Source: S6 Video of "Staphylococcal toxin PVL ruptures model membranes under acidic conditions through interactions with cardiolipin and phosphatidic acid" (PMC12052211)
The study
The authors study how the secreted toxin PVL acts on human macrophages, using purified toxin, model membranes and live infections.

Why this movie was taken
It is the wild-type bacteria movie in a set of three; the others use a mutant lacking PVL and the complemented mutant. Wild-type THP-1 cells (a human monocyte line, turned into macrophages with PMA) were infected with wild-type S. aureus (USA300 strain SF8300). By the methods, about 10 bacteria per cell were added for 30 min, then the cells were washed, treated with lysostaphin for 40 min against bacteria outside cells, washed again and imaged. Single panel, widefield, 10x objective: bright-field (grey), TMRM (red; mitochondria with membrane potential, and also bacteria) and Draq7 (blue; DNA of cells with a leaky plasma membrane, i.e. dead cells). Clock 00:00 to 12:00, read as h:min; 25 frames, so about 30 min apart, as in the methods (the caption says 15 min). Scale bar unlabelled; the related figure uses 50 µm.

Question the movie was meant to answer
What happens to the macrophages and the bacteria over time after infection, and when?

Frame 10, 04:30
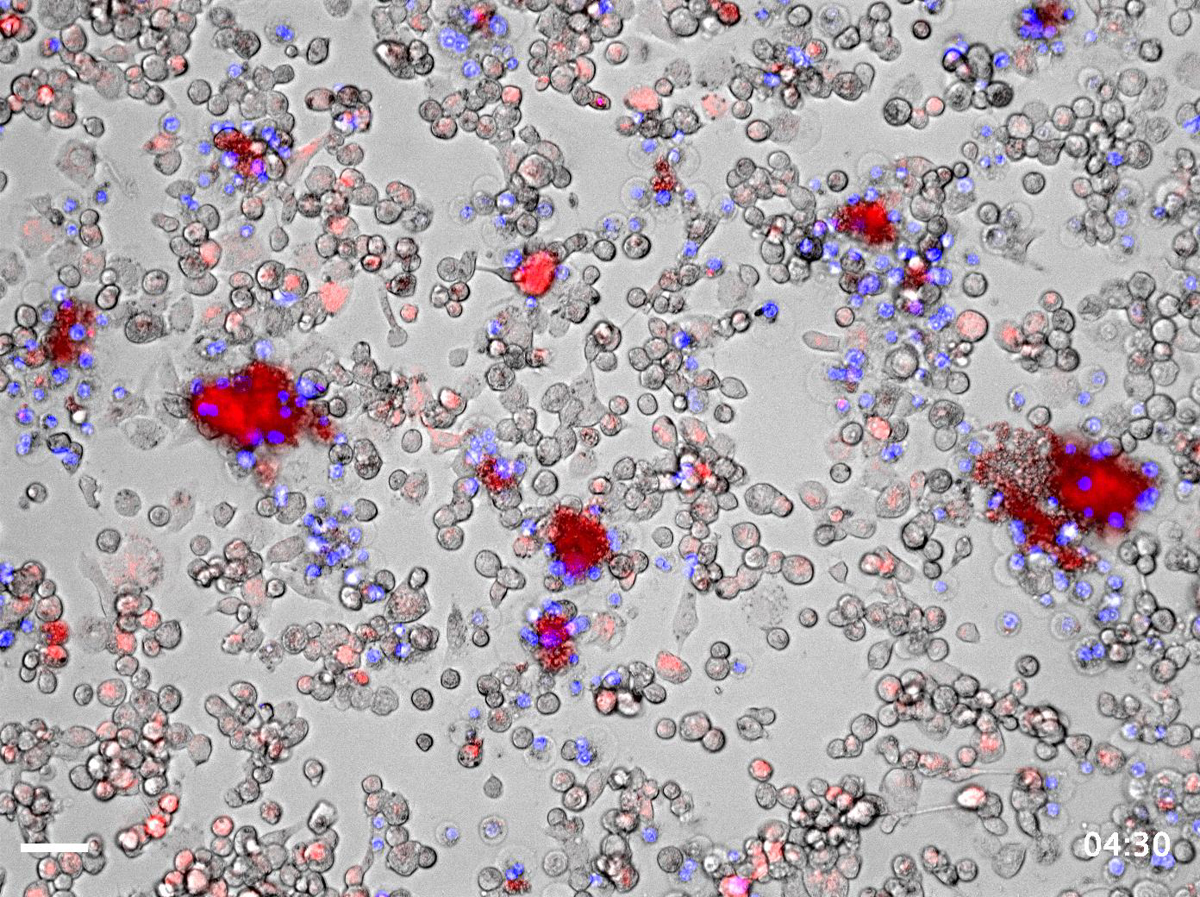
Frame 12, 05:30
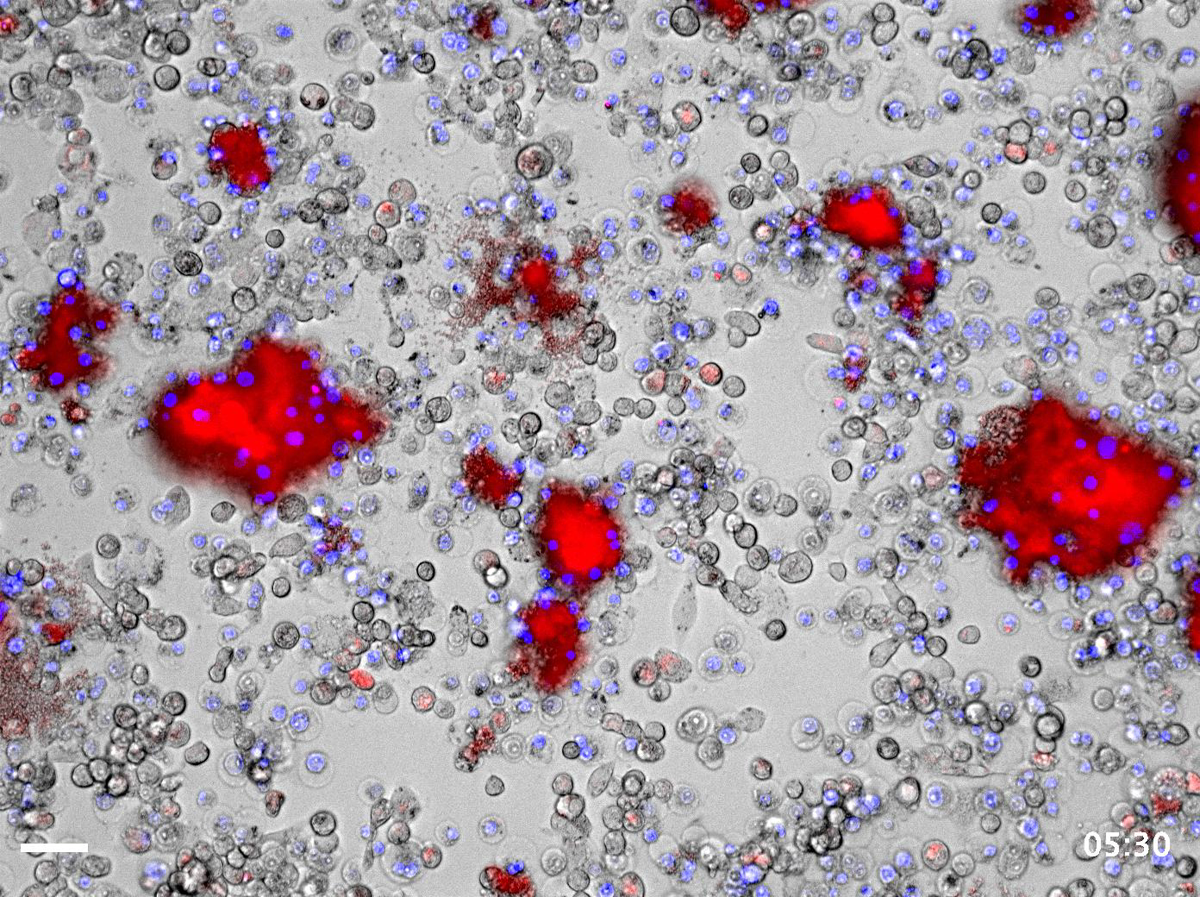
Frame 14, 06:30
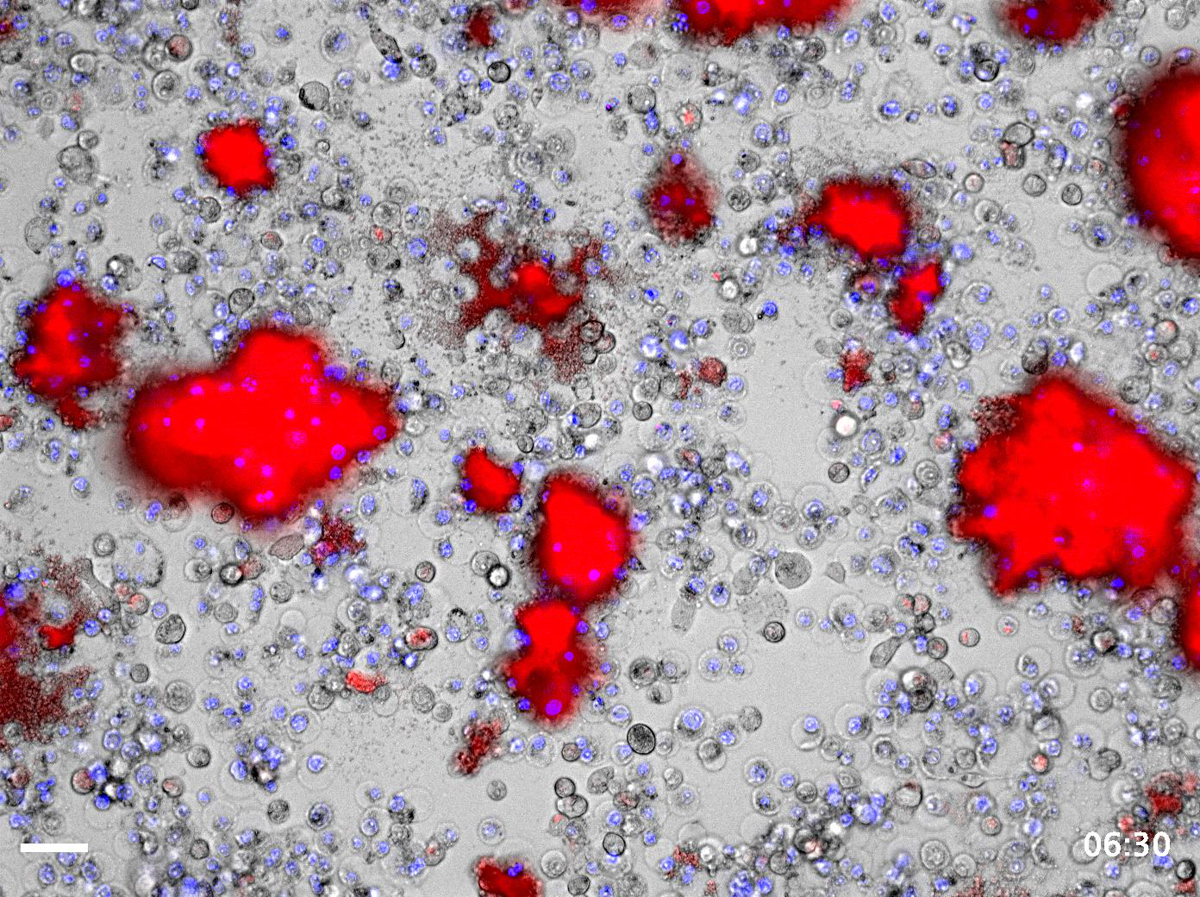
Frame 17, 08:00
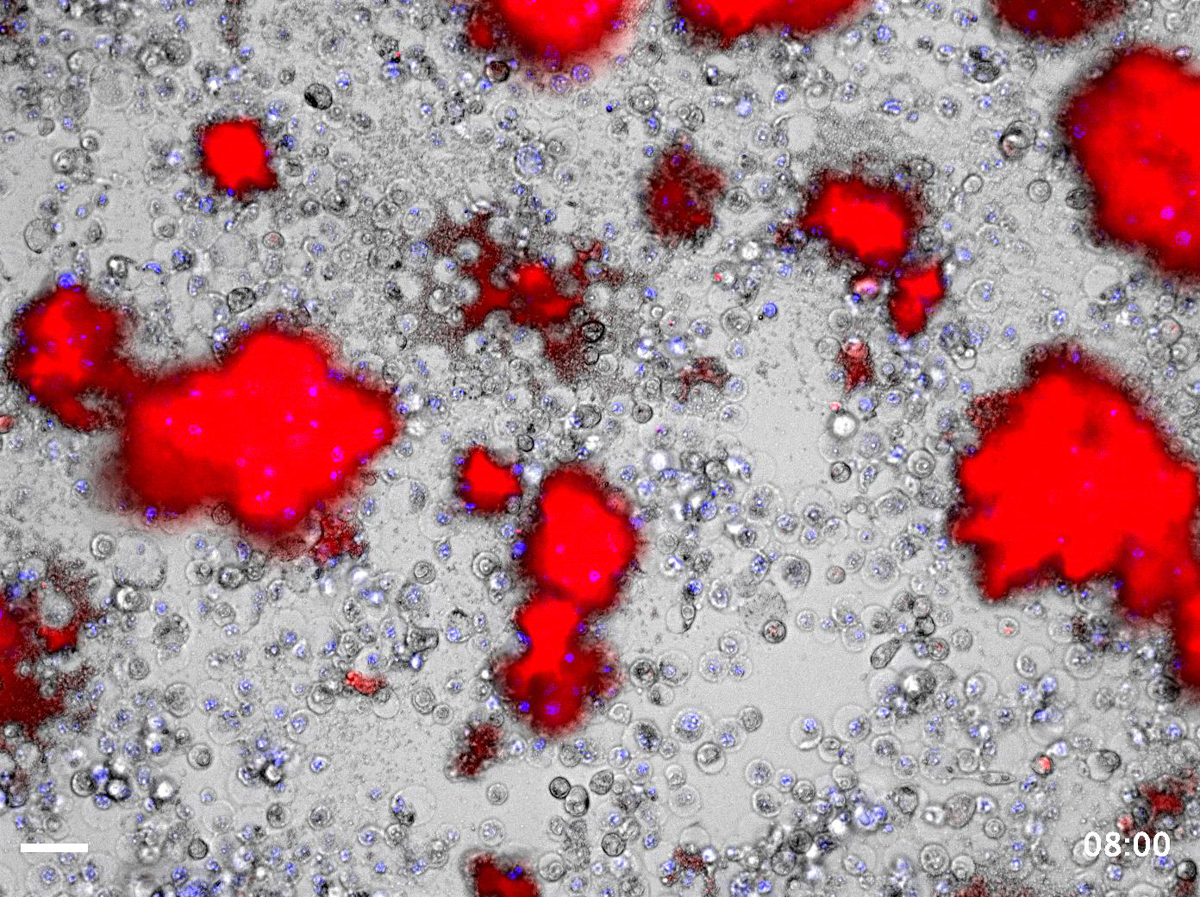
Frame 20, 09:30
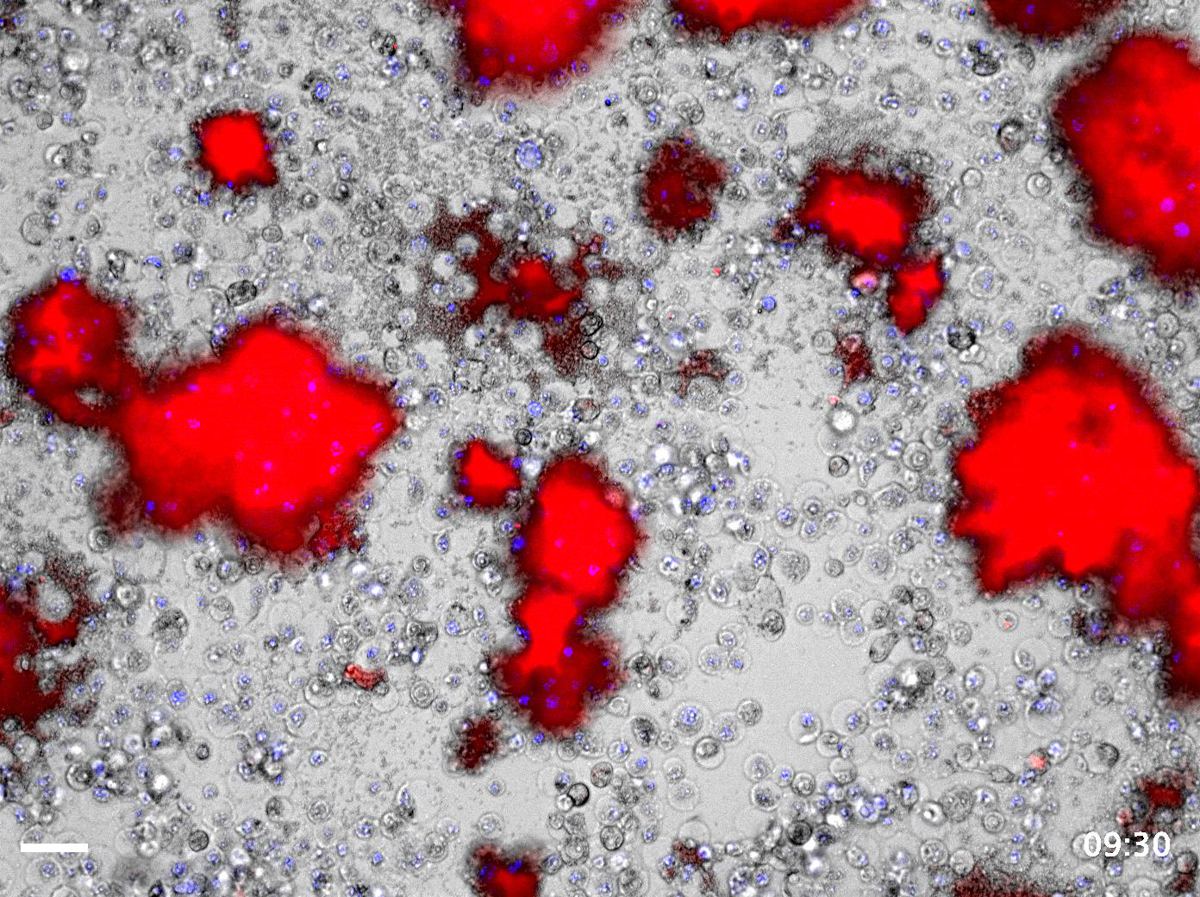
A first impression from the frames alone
Colony loosening, a TMRM-poor grain halo and field-wide grains appear together at 06:00-06:30, just before Draq7 fades: possible coordinated bacterial dispersal. Seen: the small upper-middle colony is compact at 06:00, then larger, dimmer and granular by 06:30. In the same interval a cap of almost TMRM-negative grains appears on one side of the upper-right colony, and fine grains become common across the field. Draq7 starts to fade from about 06:30. Known: S. aureus biofilms can shed cells in an early nuclease-dependent exodus, and quorum-controlled surfactant peptides promote dispersal. Inference: the shared timing would fit a switch that releases cells from several colonies and also degrades host DNA. Wholesale macrophage lysis just beforehand is the main rival, because it would supply debris and could free hidden bacteria.

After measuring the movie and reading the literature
Loose bacteria spread while colonies keep growing
Fine grains, most likely loose staphylococci, fill the spaces between dying macrophages over several hours, but only 1 of 23 tracked bacterial colonies dimmed and spread at the suspected moment and none lost signal, so a coordinated release from colonies is not supported.

First, what cannot be tested here: the S6 bacteria carry no constitutive label, and there are no agr, nuc or PSM mutants, no sterile lysis and no images between half-hours. Mechanism is therefore untested.

The boldest testable part of the idea is that several colonies loosen together at 06:00-06:30. They do not. Of 23 persistent colonies in S6, 1 dims while spreading in that interval, none loses more than 10% of its TMRM, and 22 gain more than 10%. The named small colony is real: it widens and its mean red falls 15%, yet its total rises 37%, and it was clumpier an hour earlier. In the complemented strain, 0 of 39 dim and spread at that clock time, and 0 of 6 in the mutant. Against my reading, 6 of 39 in the complemented strain do so at f10-11, just before its grains increase, so a partial release hidden by growth remains possible.

The grains are real. They appear from 05:30 in 15 of 41 background tiles, with 10 more at 06:00 and 10 at 06:30. The median measure does place the steepest rise at 06:00-06:30, almost fourfold. That exceeds one doubling in half an hour, so growth in place cannot explain it alone; arriving or settling cells, clumping or debris must contribute.

Labelled bacteria give the best guide to what the grains are. In the DsRed movie, the rings around 69 patches fill at staggered times from f7 to f13, with visible granular halos. In the GFP movie, grains beside the one colony shown become partly GFP-positive while it stays round. Applying this to S6 is inference. Debris as main source fits poorly: the mutant reaches similar numbers of dead nuclei with 9-30% of the grain signal.

Grain rise and Draq7 fall are loosely co-timed in 3 of 3 TMRM movies once colonies are masked, which favours some link, though local timings do not correlate in any of the three. Shared dependence on bacterial load is enough to explain it.

The paper reports escape and extracellular expansion and shows grains or halos in Fig 5, S11 and S14B Figs. The known nuclease-driven exodus precedes microcolony formation in flow-cell biofilms and is not tested here.

Verdict: real grains, one real colony change, loose co-timing with dye loss, and no support for coordinated dispersal.

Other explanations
1. Host debris as the main grain source (about 12%). For: appears during lysis, TMRM-poor, fast rise. Against: S7 grain signal is 9-30% of S6 for similar dead-nucleus counts; signal keeps rising to f25 after death is complete; labelled bacteria form such halos. A minor part is likely.
2. Coordinated quorum/nuclease dispersal (about 6%). For: steepest median grain rise in S6 is at f13-14, just before the main Draq7 fall. In S8 both come earlier (grains 2.1 to 9.5 and Draq7 1.00 to 0.71 at f11-12); in S7 both are later (median grains pass 3 at f16-17, Draq7 0.78 at f17), so the two are loosely co-timed in 3 of 3 movies. In S8, 6 of 39 colonies dim and spread and 9 of 39 lose total red at f10-11, just before its grains rise; 6 of 39 lose total red at f13-14. Against: 1 of 23 S6 colonies dims and spreads, 0 of 23 loses total red; 38-39 of 39 S8 colonies gain at f11-13 while grains rise most steeply; tile-level grain onset and fade time are uncorrelated (S6 rho 0.16, p 0.33; S7 -0.20, p 0.15; S8 -0.23, p 0.10). Co-timing can equally follow from bacterial load.
3. Focus shift of the one colony (about 10% for that sub-observation). For: blurred edge at f12-13. Against: the new area persists to f25.
4. Overgrowth or burst of an adjacent ghost enlarging it: plausible, a nucleus lies in the new lobe at f14; not separable.

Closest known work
Nearest, opened: PMC12052211 (source): same escape and extracellular expansion, with granular halos in labelled strains. Left as new: only the unquantified details, namely weak TMRM in grains and one colony dimming while spreading. PMC6960292 (passages opened): nuclease-dependent, Sae-dependent, Agr-independent 'exodus' in flow-cell biofilms, before microcolonies; here colonies already exist, in a static well. PMC4275032 (review, passages opened): protease, nuclease and PSM dispersal; none tested here. Abstract only: PMC11237449, Nuc1 in USA300 biofilm dispersal, no macrophages; PMC2169301, escape from human macrophages after 3-4 days.

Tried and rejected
My earlier claim that grain and Draq7 order reverses in S8 is withdrawn: with colony areas masked, both change at f11-12. My earlier claim that grains double once per frame, matching growth, is withdrawn: it holds for the mean (0.63 and 1.05 doublings) but not the median. My five hand-picked colonies are replaced by all 23 persistent ones. Grain onset against distance from colonies shows no significant relation (S6 rho -0.22, p 0.17). First tracking box for the upper-left colony cut through it. S7's mean-variance jump at f12-13 is absent in the median and not relied on. S10 Draq7 fade is unmeasurable under DsRed.

